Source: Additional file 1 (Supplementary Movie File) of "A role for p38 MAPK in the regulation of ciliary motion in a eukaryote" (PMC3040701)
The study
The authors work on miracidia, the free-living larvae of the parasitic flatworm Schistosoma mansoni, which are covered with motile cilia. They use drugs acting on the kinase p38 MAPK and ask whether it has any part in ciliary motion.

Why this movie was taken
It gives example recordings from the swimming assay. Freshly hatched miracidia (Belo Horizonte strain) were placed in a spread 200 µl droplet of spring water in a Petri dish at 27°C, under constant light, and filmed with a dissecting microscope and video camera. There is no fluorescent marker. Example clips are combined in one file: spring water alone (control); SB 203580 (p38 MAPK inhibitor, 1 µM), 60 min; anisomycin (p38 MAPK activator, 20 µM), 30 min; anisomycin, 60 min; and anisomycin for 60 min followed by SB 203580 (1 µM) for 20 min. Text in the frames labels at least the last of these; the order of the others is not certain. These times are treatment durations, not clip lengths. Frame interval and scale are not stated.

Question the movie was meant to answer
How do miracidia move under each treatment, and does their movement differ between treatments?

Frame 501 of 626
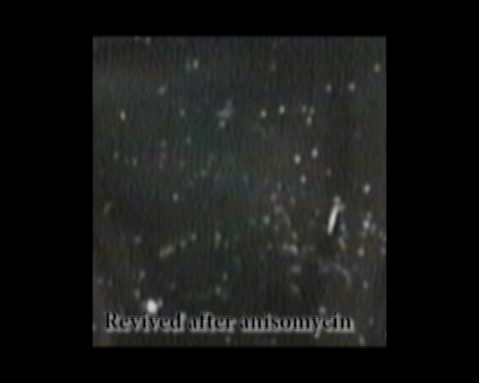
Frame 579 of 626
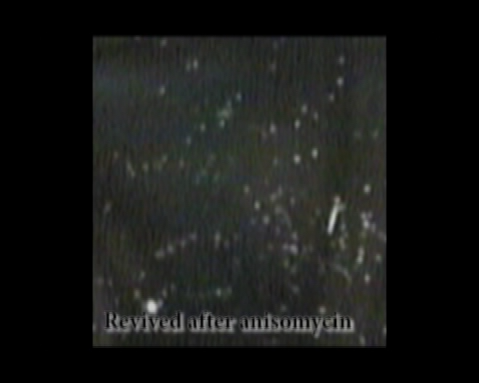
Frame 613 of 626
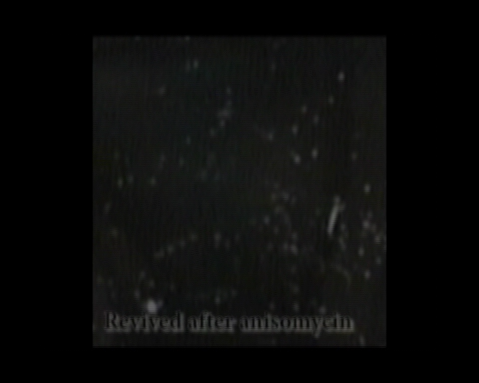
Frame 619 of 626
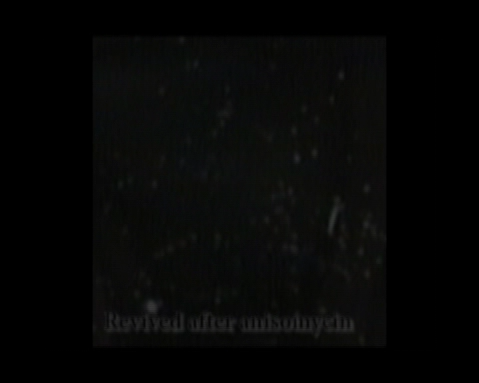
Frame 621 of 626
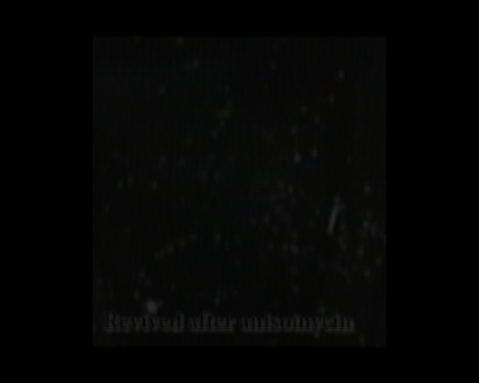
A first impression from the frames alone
Motility in the rescue clip is incomplete and uneven: some larvae cruise while neighbours stay still. Seen: some larvae cover several body lengths on different headings, and one of a touching pair beside the rod leaves while the other stays nearly in place. The best swimmers reach roughly half the control pace. Inference: neighbours share the same bath, so the difference probably lies within the larvae, such as drug uptake, phosphatase activity or remaining JNK signalling. Partial return could also mean that p38 explains only part of the arrest. Some still bodies may be inert, and whether these movers had fully stopped beforehand is not shown.

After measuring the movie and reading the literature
Some rescued larvae swim while others stay still
After the stopping drug was countered, some parasite larvae swam slowly beside bodies that stayed still, but the untreated clip has about as many still bodies and the paper already reports slow recovery, so this does not show that larvae differ in their response.

The decisive test is missing: nothing in this file shows which still spots are living larvae, and no larva is followed through arrest and rescue. That cannot be run here, so the cause of the unevenness stays untested.

Miracidia stop swimming after an hour in anisomycin and are then given the p38 inhibitor SB 203580. In the single rescue clip some cruise while neighbours stay still. That contrast is real: 20 of 99 tracks move, 14 creep and 65 are still; at any instant about 12 of 72 objects move. Headings are mixed, so this is not a current. The same tracker finds no movers among 171 tracks at 60 minutes of anisomycin and 134 of 211 in the control.

Movers average 29% of control pace, and the best reach about 60%. Equal magnification is assumed; similar spot widths, 6.5 and 6.1 px, agree but are weak evidence.

One described event is wrong. The pair beside the rod does not part: a swimmer passes over a still spot and goes on.

The untreated clip counts against the inference. Spots that stay put throughout number 52 in control, 56 in SB alone and 54 in rescue. Still bodies are therefore usual in these preparations. The fixed central pair is about twice as bright as movers and may not be typical larvae.

Some measurements point the other way. Still spots are a larger share in rescue, 69% against 41%. Creeping tracks are common in rescue but 1 of 211 in control. Most still spots are as wide as movers and overlap them in brightness, so they could be larvae. Part of the population probably remains impaired. Uptake, phosphatase, JNK and plate loss are all unmeasured.

The source paper already states that swimming returned at only 0.4-0.6 mm/s, against 2.17-2.38 mm/s in controls, and that tenfold dilution in spring water also restarted it. Incomplete recovery is published, and a need for SB 203580 is not shown. All five figures were opened; none plots the rescue. What remains unreported is the spread between objects, which also exists at 30 minutes of anisomycin.

Most likely this is graded, partial recovery against an immobile background (about 0.6). Real unevenness among living larvae is possible (about 0.3). It would need the same larvae tracked through arrest and rescue with a viability stain, beside dilution-only and continued-anisomycin dishes. PMC6353789 and PMC5071895, opened, have no such assay, and six searches found none, but one clip is too little to claim novelty.

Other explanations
1. Live larvae differ inside (drug uptake, phosphatase, JNK). For: neighbours share the bath; speeds range from creeping to 60% of control; most still spots are larva-sized. Against: still spots are as many in control, and nothing per larva is measured. 0.25 as the main cause; the named molecules are untested.
2. Some larvae have lost ciliated plates. For: anisomycin speeds plate release (Fig. 5B). Against: that was in transformation medium and scored from 2 h; plates cannot be seen here. 0.1.
3. Stop-and-go swimming. Against: 0 rescue tracks had both moving and stopped spells; the five late-starting tracks inspected gave no clear restart from rest, though a slow restart over a longer time cannot be excluded in so short a clip. 0.03.
4. Current, drift or video artefact. Against: mixed headings, fixed still spots, no cut or repeated frames within the clip. 0.02.
5. p38 explains only part of the arrest. Not testable here: no time course, and dilution in spring water also restored swimming, so SB 203580 is not shown to be needed.

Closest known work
PMC3040701 (source, opened) is nearest: same clip; reports reversible arrest and slow recovery. Left over: only the per-object spread and the still-spot counts. PMC6353789 (opened, passages): Smp38 knockdown and inhibitors, cites the source for ciliary motion and mentions uneven dsRNA uptake in larvae; no miracidial recovery assay. PMC5071895 (opened, passages): PKC and ERK in early schistosomules; no hit on miracidia recovery. PMC6358113 and PMC4331428 (listings only, not opened): snail peptide effects on miracidial behaviour; SB203580 reducing Eimeria motility. Six searches found no paper on uneven recovery of miracidia; the search covers titles and abstracts only.

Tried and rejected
Restart or stop events: 0 tracks in rescue; five late-starting tracks inspected, no clear restart. Bulk flow: rejected by headings. Size and brightness to separate larvae from debris: failed, they overlap except for the brighter central pair. Touching pair parting: a pass-by. Whole-clip spot counts in the anisomycin clips are inflated by dish scratches, so only control, SB and rescue were compared. Frames 597-625 fade to black and were not used for speed.

